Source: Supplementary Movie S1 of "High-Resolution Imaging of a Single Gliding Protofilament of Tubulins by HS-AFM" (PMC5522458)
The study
The authors use high-speed atomic force microscopy (HS-AFM) to image an in vitro gliding assay, in which surface-fixed kinesin motors act on microtubules, at higher resolution than light microscopy allows. It is a purified system with no cells: porcine brain tubulin and a human kinesin construct (residues 1-465).

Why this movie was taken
It is part of the basic description of the assay. Mica carries a biotinylated lipid bilayer (DPPC/DPTAP/biotin-cap DPPE), then streptavidin, biotinylated kinesin and taxol-stabilised microtubules, imaged in buffer with 2 mM ATP. On this bilayer streptavidin forms separate small islands, so the surface is uneven. Nothing is fluorescent: it is a single-panel topography image, and the colour scale presumably shows height (brighter is higher). Scan area 4000 × 3000 nm; the scale bar works out at about 500 nm. The printed clock runs from 0 to 530 s. Whether the same area stays in view throughout is not stated.

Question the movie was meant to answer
What filamentous objects can be seen on this surface, what are their sizes, and how, if at all, do their positions change over time?

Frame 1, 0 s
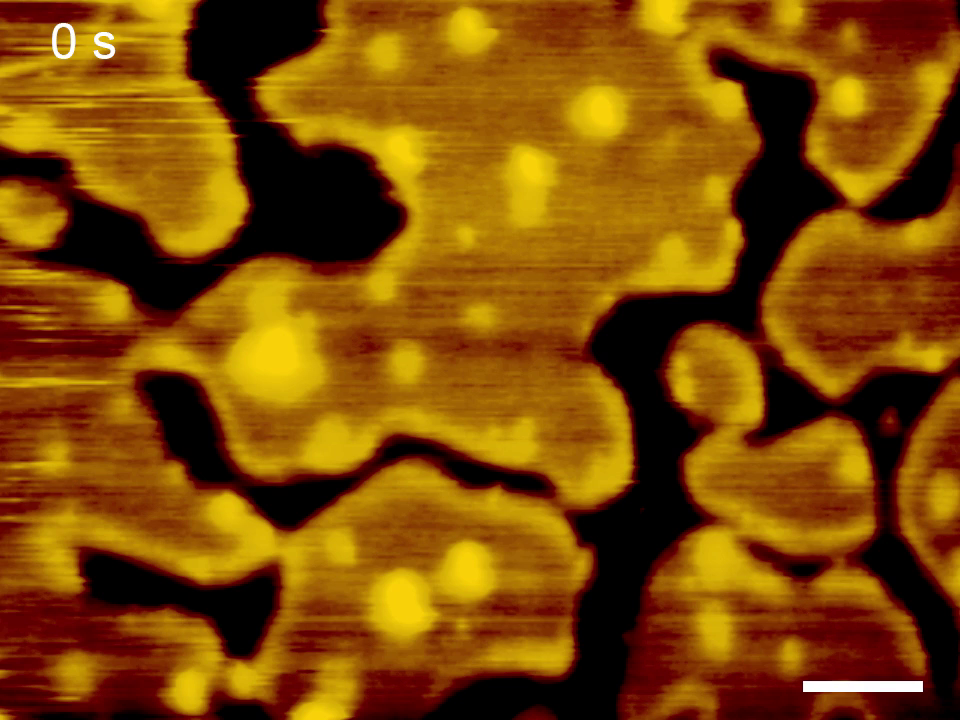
This is a reconstituted motor surface: kinesin-1 heads, tethered through biotin and streptavidin to a lipid bilayer on mica, act on taxol-stabilised microtubules. In a gliding assay each motor hydrolyses ATP and steps 8 nm at a time toward the microtubule plus end. Because the motor is anchored, the filament slides instead, minus end leading. Taxol keeps the roughly 25 nm-wide tubulin tube from depolymerising, so any shortening or splitting would need another explanation. The experiment asks what tubulin structures this surface holds, at a resolution that could separate whole microtubules from thinner pieces such as protofilaments, and whether the motors transport them.

At 0 s no filament is recognisable. The surface is a patchwork of plateaus, from about 400 nm to over 1 µm across, with raised rims and lower channels between them. These are probably the streptavidin islands, where kinesin should be concentrated; the channels would then offer few or no motors, so a gliding filament might have to bridge them. The rounded mounds on the islands, up to about 400 nm wide, are far too large for single motors and may be protein aggregates or lipid material. Individual kinesins are not resolved, so their density and activity cannot yet be judged.

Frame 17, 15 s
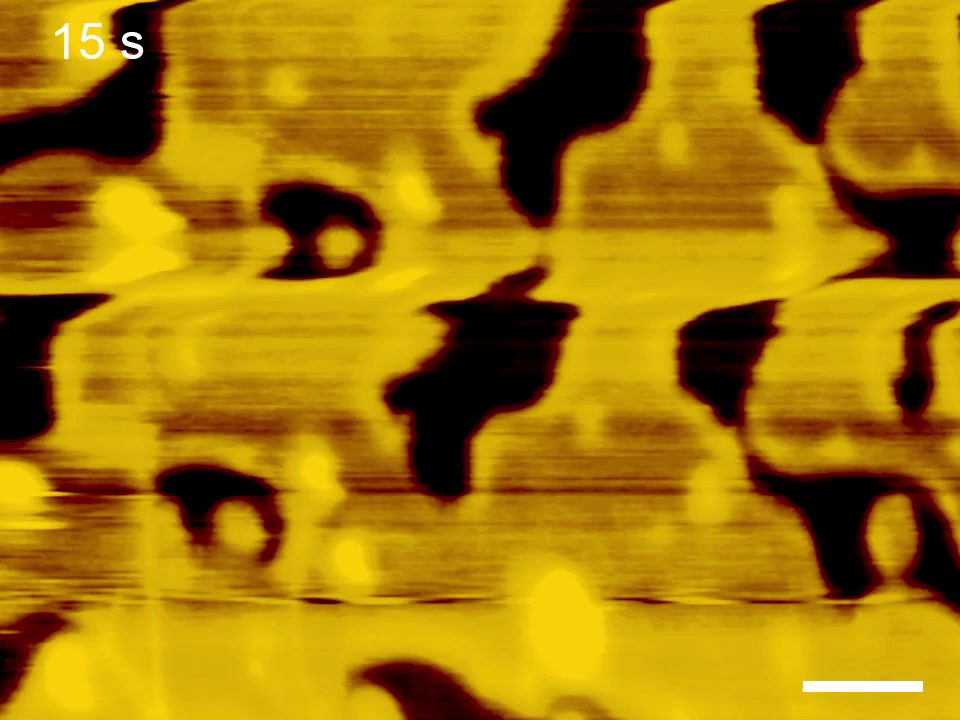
Kinesin's support behaves as a firm footing rather than a fluid one. Over the first 5 s the islands and mounds keep their outlines and spacing, and at 10 s the same pattern is still recognisable although shifted. DPPC bilayers are known to be gel-like at room temperature, which would probably hold anchored motors still enough to push a microtubule instead of slipping in the lipid.

By 15 s the islands are a different set, but no remodelling is needed to explain this. One channel and one hole enclosing a small islet each appear twice, offset by the same ~1.2 µm, so the scanned area was moving during acquisition. Positions cannot be compared with 0 s, nor does the general rise in height signal show protein accumulating.

No filament is clear. A faint, narrow straight line crosses the surface on the hole's side and seems to recur with the same offset; it could be a thin tubulin structure, but this needs a steadier view.

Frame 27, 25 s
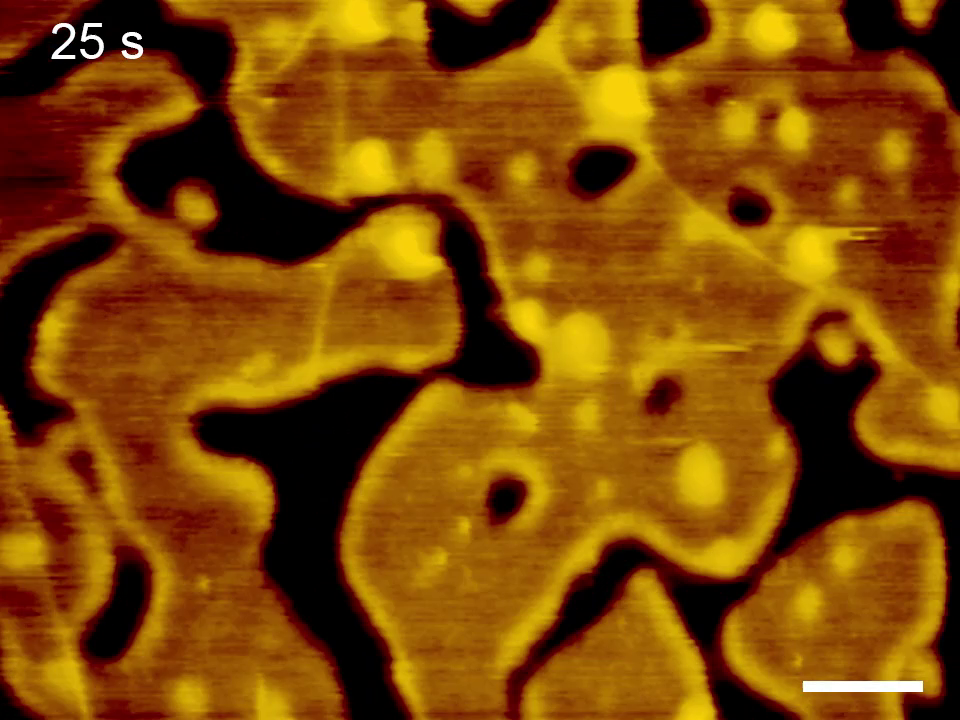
The motor surface now shows thin filaments, and they do not behave alike: two stay put while a third withdraws from a channel. One resident runs about 1.5 µm from a large mound, across an island and past a small hole to the next promontory; another shows about 400 nm across the arm of a neighbouring island, with a fainter stretch beyond the channel roughly in line with it. Both look low, no higher than the rims, so they may be thinner tubulin pieces such as protofilaments, though no height scale confirms this.

Between 20 and 25 s both keep their place relative to islands and holes. Kinesin-1 at saturating ATP typically glides microtubules several hundred nanometres per second, which would have cleared the short one away, so these two are probably held by adsorption or poorly stepping motors; a long filament sliding along its own axis would show only at its ends.

A third strand spans the neck of the upper-left channel at 20 s and probably continues onto the island beyond. By 25 s the neck is open and only a fine trace remains on the near side. It could have glided off or detached; the unsteady scan at 20 s and the single interval cannot separate these.

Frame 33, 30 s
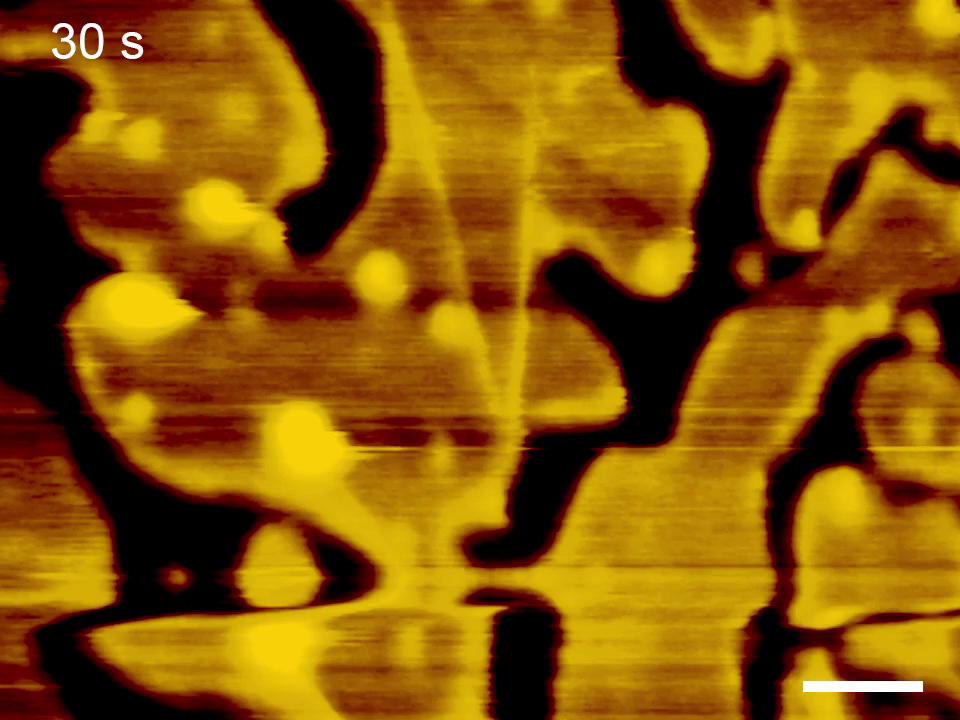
The surface carries more thin filaments than the earlier pair, but this interval says nothing about gliding: none of the islands at 25 s can be matched at 30 s, so the probe has moved to a new area. Here two nearly straight filaments, each about 1.5 µm long, run across one island and converge at its edge, next to a channel. Both again stand barely above the island, which supports the idea of structures thinner than a whole microtubule.

The V could be two filaments overlapping, or one microtubule or sheet splayed into groups of protofilaments; a single image cannot show which, or whether kinesin pulled them apart. Single protofilaments are much more flexible than microtubules, so such straightness suggests small bundles, or strands held along their length by motors or adsorption. Below the junction the filament path merges with the island rim, and the flattened, stretched outlines farther down reflect the moving scan, not island fusion.

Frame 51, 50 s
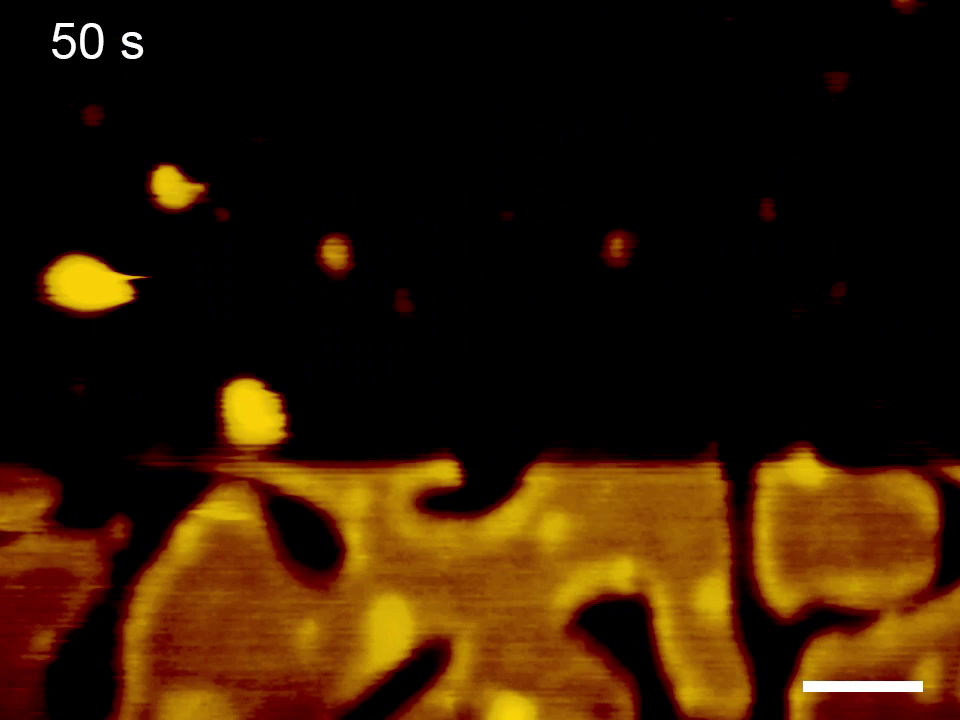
The thin filaments are now being lost piece by piece while the motor-coated islands under them keep their shape. From 30 to 45 s the same islands stay in view. One arm of the V loses about 0.6 µm from its end near the junction; the other loses almost 1 µm from its far end and survives mainly as a short stretch beside the junction. What is left also stands lower than at 30 s, and strands seen across the channel at 35 s shorten and fade. Because the two arms retreat separately, they were probably overlapping filaments rather than one splayed microtubule.

The ends recede at roughly 40-70 nm/s, slower than typical kinesin gliding. Slow sliding along each axis could explain either arm, but no advancing end is visible, and the strand across the channel shortens in place. Disassembly or detachment is therefore at least as likely: thin tubulin pieces lack the lateral contacts that stabilise a whole tube, and the scanning probe may dislodge them. In another kinesin assay, split-off protofilament bundles broke up with a half-life of about 30 s [PMC5175155].

At 50 s the blank upper region is a height-tracking fault, with only tall mounds registering, so the arms' fate there is unknown.

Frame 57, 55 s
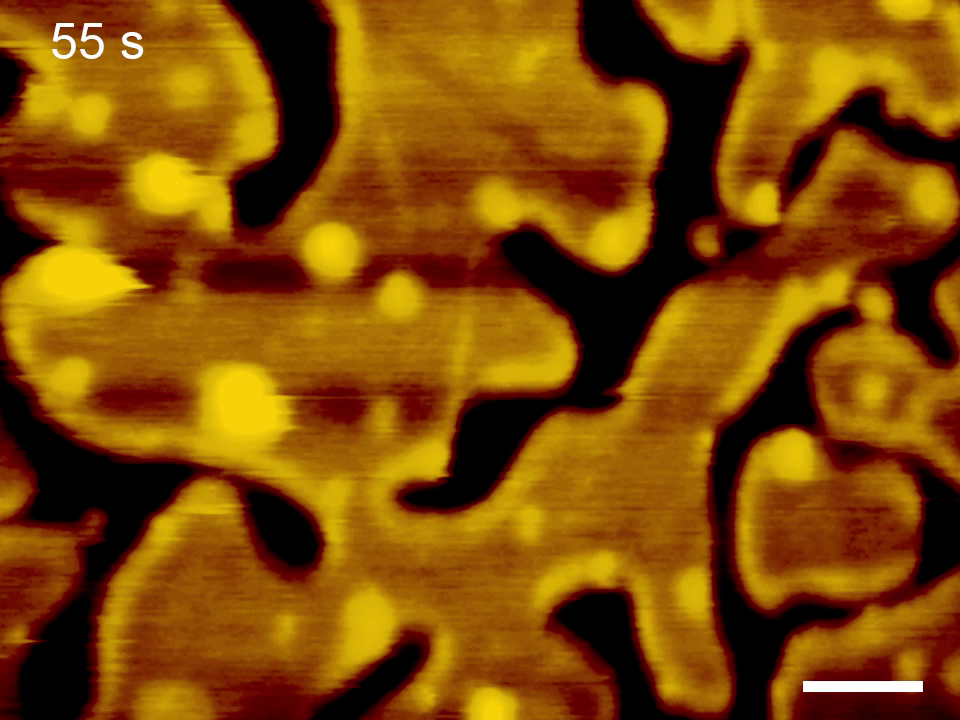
The motor-bearing islands came through the interval intact, and little tubulin is left for kinesin to move. Where 50 s was blank, continuous islands return at 55 s around the same tall mounds, so the blank was lost height tracking and not stripped streptavidin. Islands, holes and mounds are all displaced together by up to about 80 nm, which is drift and not transport.

One faint, thin filament, about 400 nm long and perhaps more, crosses the arm of the left-hand island down to the channel edge. It is probably the stretch that survived beside the V junction, suggesting that this segment is held more firmly than the rest, by bound kinesins or adsorption. Even fainter lines on the island above could be remnants of other filaments, but are too weak to count. With the upper region unseen at 50 s, neither gliding nor further shortening can be timed here. The dark bands level with the mounds follow the scan lines and do not show thinning of the islands.

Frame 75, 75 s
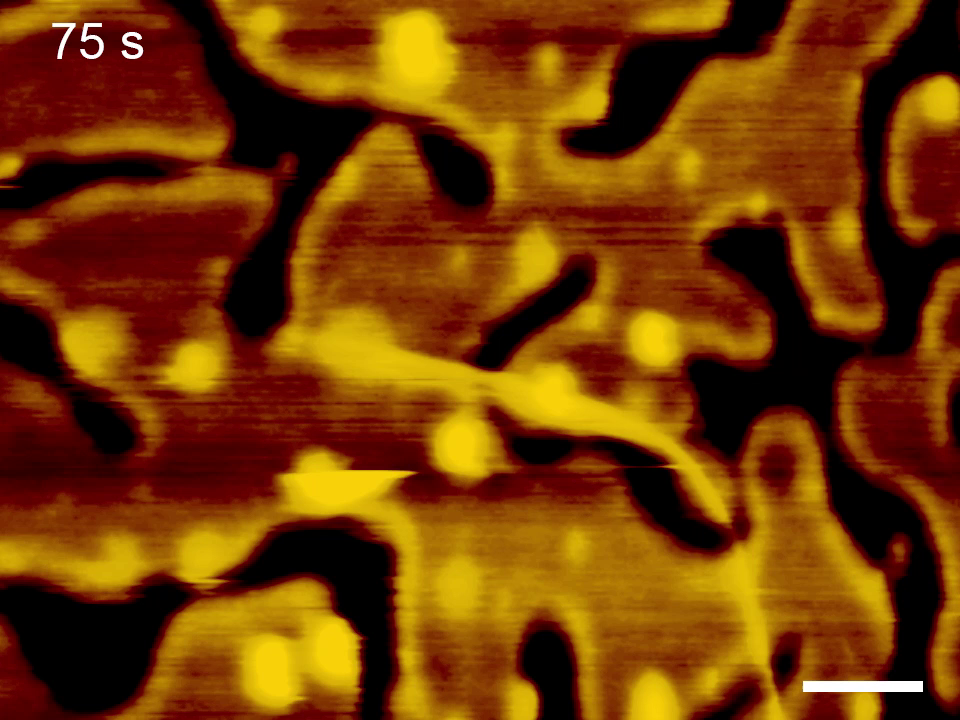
The surface now shows a much more substantial tubulin structure, probably a whole microtubule or a bundle, though its transport cannot yet be judged. Until 65 s the short remnant by the old V junction keeps its place while staying faint, so kinesin is not carrying it and the earlier rapid loss has largely stopped. The scan then moves: the tadpole-shaped hole at 75 s is the one seen at 55 s, displaced by about 1.6 µm. Most of the new filament therefore lay outside the earlier view and did not glide in.

It runs about 2 µm from a mound, over channel ends and past holes, rising nearly as high as the mounds, which supports the earlier strands being thinner tubulin pieces. Past the last hole it bends and continues as a lower, narrower strand. This could be a partly split microtubule or a second filament meeting its end. Such a bend in a stiff tube implies force or pinning, perhaps from kinesins or adsorption.

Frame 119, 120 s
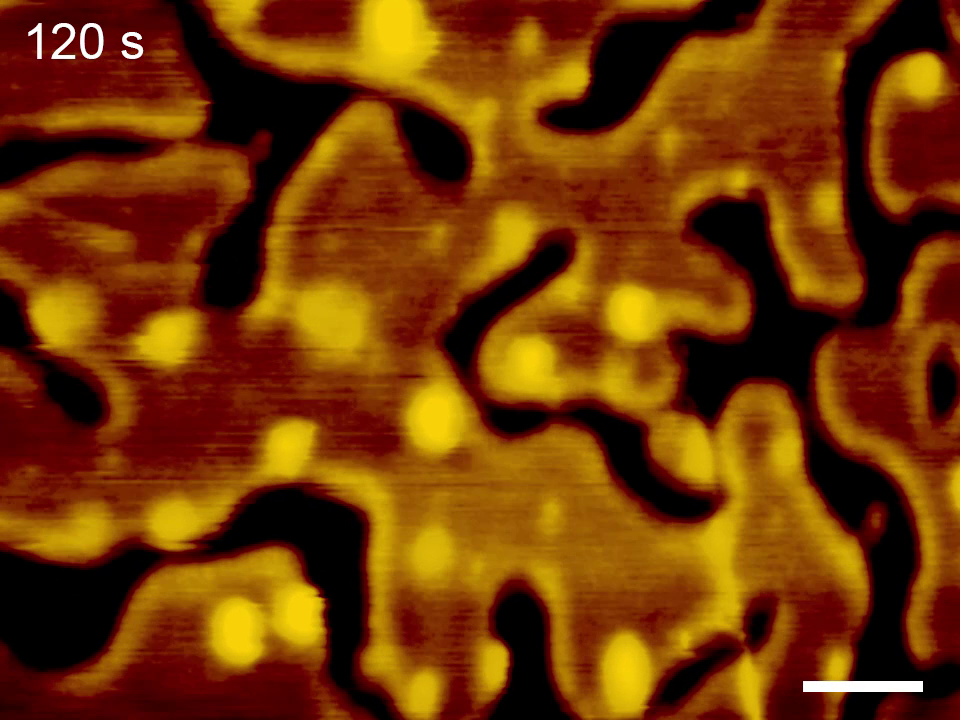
Kinesin most likely drives this large filament along its own length, but only the last part of its departure shows transport directly. First its curved tail straightens and withdraws from the narrow channel beside the finger-shaped island, about 0.5 µm by 90 s. By 95 s it has crossed the inner island, and by 105 s it has left the last stretch. The tail averages about 30 nm/s at first, then roughly 100-200 nm/s; island drift is only about 0.1 µm. Release from a sticking point, or better motor engagement, could explain the acceleration.

The opposite end does not visibly advance until 95 s: it stays at the edge of the wide channel while the filament shortens from about 2 to 1.2 µm. Either tubulin was lost from the tail, or the front hung over the motor-poor gap where the probe could not follow it. At 100 s a strand appears beyond this channel, in line with the rest, and by 105 s about 0.6 µm lies there and none behind. This crossing is the clearest sign of gliding so far.

Beyond the channel it moves slightly farther, then is faint and shorter by 120 s, so breakage, disassembly or detachment probably contributed. The narrow strand past the old bend stays behind, so it was a separate filament or island rim.

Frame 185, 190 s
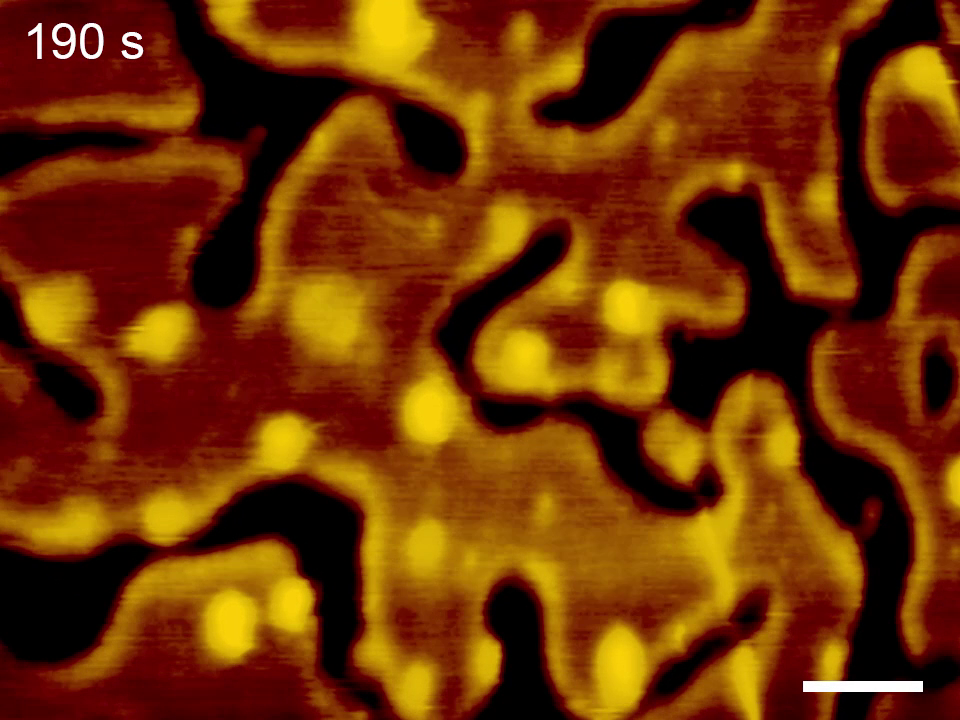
Kinesin now appears to carry filaments slowly enough to follow, and one of them across a channel. Beside the large mound at the top, a filament appears by 155 s, reaching the channel edge. By 165 s a fine bridge touches the tip of the island opposite, and by 180 s the strand beside the mound is gone. At 185 s a thin strand about 0.3 µm long lies on that opposite island; at 190 s it has moved about 0.15 µm farther toward a small mound, roughly 30 nm/s. The sequence is best explained by one filament gliding from island to island, although its identity across the gap is inferred.

The second case is on the finger-shaped island. From the strand near its base, which bridges the slit-like hole by 150 s, a leading end advances along one side at about 30-40 nm/s and reaches the tip by 170 s. By 190 s only a trace remains there, so the filament either glided off over the channel or detached.

Both speeds are far below typical kinesin-1 gliding. A strand beside the upper-right mound, present by 155 s, stays, and at 190 s the strand at the finger's base points briefly toward the small islet. The islands move only slightly together, so drift cannot explain these changes; separate filaments landing and detaching remain possible.

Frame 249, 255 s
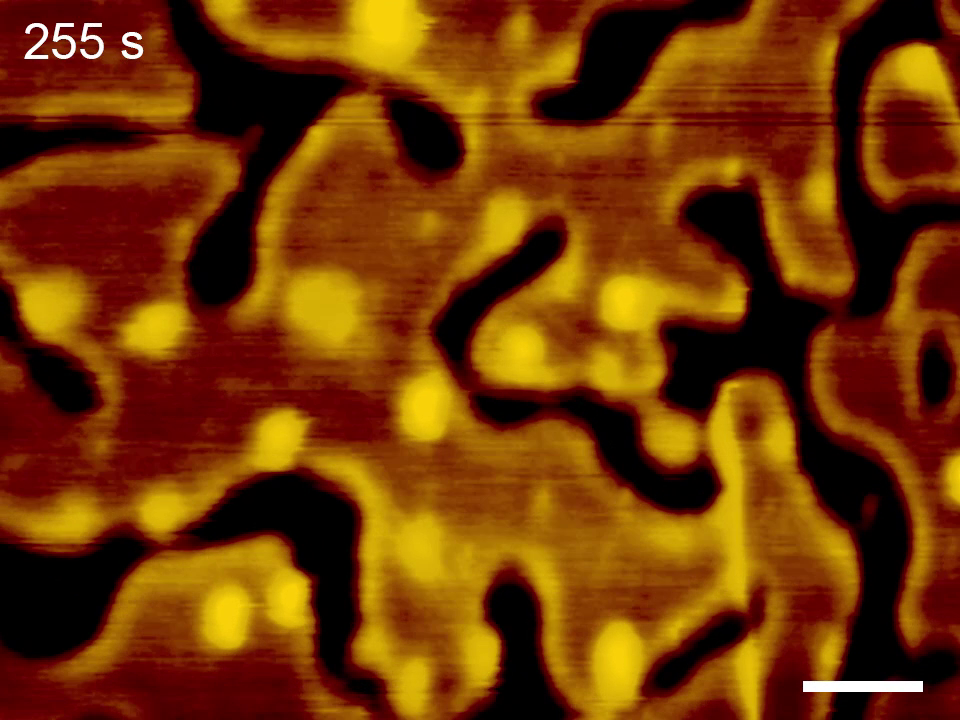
Kinesin probably brings a new filament onto the finger-shaped island, after an older strand at its base has left. The strand reaching toward the islet has withdrawn from the channel end by 195 s. At 220 s a fine line runs from the finger's base to the slit-like hole; by 225 s it has swung into one or two arcs across the neighbouring island and no longer crosses the slit, and by 230 s only a broad, low smear remains along the channel edge. The sideways bend suggests a thin, flexible piece pulled or swept aside, but gliding and detachment cannot be told apart. The ridge beyond the slit persists throughout, so it may be island rim.

A separate strand, about 0.5 µm long, appears beside the U-shaped channel at 220 s and extends past a mound to the opposite channel edge by 225 s, about 80 nm/s. It then fades in place and is largely gone by 245 s.

From 235 s a straighter filament again bridges the slit, showing about 0.35 µm. Its front moves up the finger at roughly 30-60 nm/s and reaches the tip by 250 s, so gliding explains it better than landing. By 255 s it is about 1.4 µm long. The islands stay fixed, so only the tubulin is moving.

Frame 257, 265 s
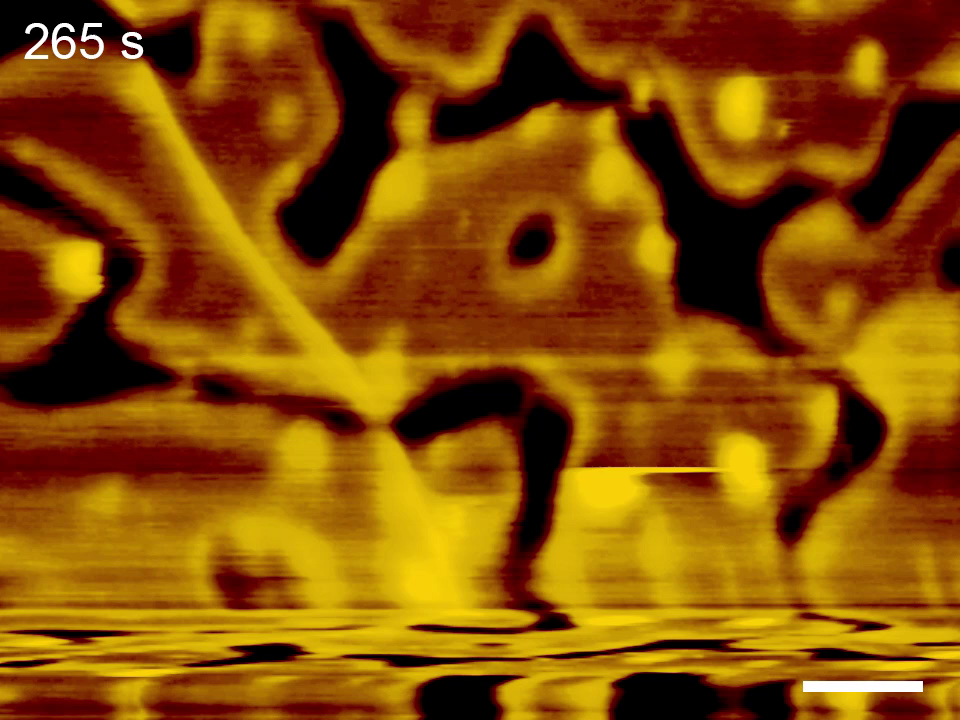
Kinesin does not visibly carry the new filament any farther while it can be followed. From 255 to 260 s it stays along the finger-shaped island and across the slit-like hole, with its front still at the island's tip. It has run out of island there, so the front probably faces a motor-poor channel; a stall, a pause between runs or adsorption would all look the same.

At 265 s the islands are a different set, so the probe has moved and the old filament's fate is unknown. The new area holds a larger tubulin structure, nearly straight for about 2 µm and probably continuing almost 1 µm more beyond a channel, where scan distortion makes it unreliable. Its prominence and stiffness suggest a whole microtubule or a bundle. The apparent width, over 100 nm, cannot decide between them because the tip broadens everything. It crosses two channels, so motors or adsorption on the neighbouring islands could support it across motor-poor gaps. One view cannot show whether it glides.

